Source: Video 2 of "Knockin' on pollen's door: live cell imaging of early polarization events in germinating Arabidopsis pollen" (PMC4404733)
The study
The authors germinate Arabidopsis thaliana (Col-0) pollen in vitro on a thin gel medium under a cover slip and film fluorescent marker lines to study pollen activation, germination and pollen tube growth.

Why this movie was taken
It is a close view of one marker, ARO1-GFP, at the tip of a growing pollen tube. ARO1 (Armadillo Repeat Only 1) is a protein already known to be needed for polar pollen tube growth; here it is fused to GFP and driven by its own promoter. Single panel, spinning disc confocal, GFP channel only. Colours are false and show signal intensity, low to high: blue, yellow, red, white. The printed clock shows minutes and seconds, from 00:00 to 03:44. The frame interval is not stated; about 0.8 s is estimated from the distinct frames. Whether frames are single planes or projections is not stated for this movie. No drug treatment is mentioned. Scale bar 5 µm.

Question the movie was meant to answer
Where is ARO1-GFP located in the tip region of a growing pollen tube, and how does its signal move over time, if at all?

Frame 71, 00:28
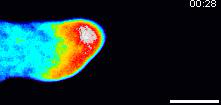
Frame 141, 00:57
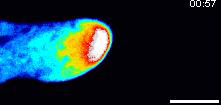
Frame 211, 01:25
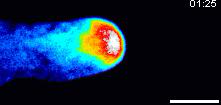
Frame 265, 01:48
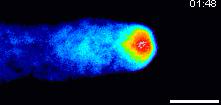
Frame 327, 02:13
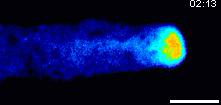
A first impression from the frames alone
ARO1-GFP loads the apex while the foremost point stalls, then the tube surges about four-fold and the pool thins. Seen: the densest pool grows into a crescent at 00:57 and enlarges until about 01:08, while the foremost point gains only about 0.1 µm and growth moves to the flank. The tip then accelerates from about 2 to about 9 µm/min. Speed rises within roughly 20-30 s and then decays slowly for over a minute. The pool shrinks early in the surge, recovers at 01:29 and is nearly gone by 01:40. Established: in oscillating lily tubes, secretion rises before growth rate. Inference: material accumulating during a turn may be spent in one burst with a fast rise and slow decay, so pool size would relate to later growth rather than current speed. The recovery at 01:29, saturation of the display, and having only one surge all limit this.

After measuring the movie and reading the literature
Pollen tube tip brightens, turns, then grows faster
In one pollen tube filmed through one turn, the bright pool of a growth protein at the tip peaked about half a minute before growth reached a four-fold higher speed, but the single event, clipped display and fading of the movie mean it cannot show that the pool fed the growth or was used up by it.

This rests on one tube, one turn and one surge. Three needed tests could not be run: repeated surges, unsaturated bleaching-corrected intensity, and free GFP at this time scale. A fourth, whether the pool moves to the new growth site before growth does, was run and came out against.

A pollen tube extends by fusing vesicles at its apex, where ARO1-GFP labels vesicle-rich cytoplasm. The first reader saw the bright pool enlarge while the tip stalled, then thin as the tube surged.

The surge is real. The foremost point moved at about 1.8 µm/min, slowed to 0.45 at 01:01 and reached 9.3-9.6 at about 01:35. The white pool peaked at 01:08, about 26 s earlier.

The stall is mostly a change of direction. The fastest wall expansion stayed at 1.86 µm/min or more at all four edge thresholds, on the lower flank from 00:34 to 01:03. There was a mild overall slowdown too, from 1.59 to 1.32 µm/min averaged round the dome.

Whether the pool feeds the surge is untested. Against it: white areas of 9.3 and 6.7 µm² at 00:00 and 00:13 were not followed by a surge, and the pool recovered at 01:28 during acceleration. For it: area gain rose 26 s after four of the first five pool readings, including those early ones, and the cone-to-tube ratio at 01:07 was its highest so far.

Thinning is confounded by fading. Shank signal falls about ten-fold in rank, and the cone-to-tube ratio rises during the surge. Yet frame-relative pool area falls early in the surge before recovering, and the apex alone drops near 01:39, so a modest real loss is possible.

No other opened movie can test this (0 of 2). Movie 3 shows loading before fast growth at germination, then a lasting pool. The paper plots that order for 30 tubes, with elongation peaking nine minutes after the ARO1-GFP maximum (Fig. 4D). One example tube shows less ARO1-GFP during reorientation (Fig. 4C), and another a pool maximum followed by arrest (Fig. 5B). Figures S5B,C show lag phases then fast growth, without ARO1-GFP.

Nearest known work: the source's minutes-scale result; slowing before turning in Arabidopsis guidance; secretion leading growth in lily. What is left is one seconds-scale instance. I judge it ordinary slowing in a turn followed by faster growth (about 65%), with cause open.

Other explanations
(1) Loading precedes and feeds the surge (the reader's model): about 25% as a causal account. For: pool peak at 01:08 and speed peak at about 01:35; area gain rose 26 s after four of the first five pool readings, including the early ones; cone-to-tube ratio was at its highest so far at 01:07; mean tube data in the paper show the same order over minutes. Against: foremost speed did not surge after pools of 9.3 and 6.7 µm²; the pool recovered at 01:28 during acceleration; after 01:30 pool peaks (93, 117, 144, 159 s) and speed peaks (95, 118, 143, 163 s) nearly coincide by peak-picking, while cross-correlation gives window-dependent lags. Size-predicts-speed is not supported on the raw area; fading makes the comparison of early and late pools uncertain.
(2) Fading (bleaching, focus drift, or real decline) plus a colour threshold explains the 'pool nearly gone' clause: about 60%. For: roughly ten-fold fall of shank rank signal, cone-to-tube ratio not falling in the surge. Against: apex-only drop at 01:39 and fall of frame-relative pool area at 01:07-01:26, which fit a real modest redistribution.
(3) Out-of-plane bending makes an apparent stall and surge: about 15%. For: single plane or projection is not stated, tube turns and narrows. Against: area and wall-rate measures change together and speed decays smoothly over a minute. The edge-sharpness measure was too noisy to decide.
(4) Dilution of the pool by new tip volume: possible, not tested.
(5) Speed artefact of thresholding: rejected.

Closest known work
Nearest opened: PMC4404733 (source): same marker, pool rise before fast growth in a 30-tube mean. Left as new: only one seconds-scale instance in an already formed tube during a turn.
PMC5698331 (opened, passages; Arabidopsis guidance): cites vesicles and active ROP1 moving to the future growth site before turning, shows asymmetric wall deposition before turning, and reports frequent slowdown right before turning. Same: slow, then turn. Differs: imposed cue, CRIB4-GFP and propidium iodide, no post-turn surge in the passages read; and my pool position did not lead the growth site.
PMC5371762 (opened, passages; lily): secretion anticipates growth by about -100 degrees, returns before growth after KCN; other species and label, many cycles. It cites McKenna 2009 (PMC2782290), which I could not open.
PMC6092427 (opened, passages; lily): slow and fast growth phases; says secretion and wall accumulation precede maximum elongation; no vesicle marker in passages read.
PMC5853864 (opened, passages; Arabidopsis Col-0): steady, arrested and oscillating growth; about 49 s period in one series; no vesicle pool.
PMC3095309 (opened, passages; tobacco GFP-SYP124): vesicle and membrane signal with growth rate; no loading before turns in passages read.
PMC2635010 (apical secretion and reorientation): not in the open collection.

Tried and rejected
Pool position leading growth position: not supported at four thresholds; the coarse r = 0.57 is withdrawn as evidence. Consistent pool-to-speed lag: high-passed correlation is broad and changes with window (about +0.5 at +24 to +27 s over all frames; +0.5 at +12 to +14 s and -0.6 at -8 s in frames 250-390). Full stall of growth: rejected, flank at 1.86 µm/min or more. 'Early pools led to no growth at all': too strong, area gain rose after them. Threshold artefact of speed: rejected. Duplicate frames: none exact, but lag-1 noise correlation 0.45 suggests temporal blending. Illumination jump at 01:39: no matching step in shank. Edge width as focus measure: too noisy. Linear intensity: not recoverable, Royal scale ordered by an assumed colour path.

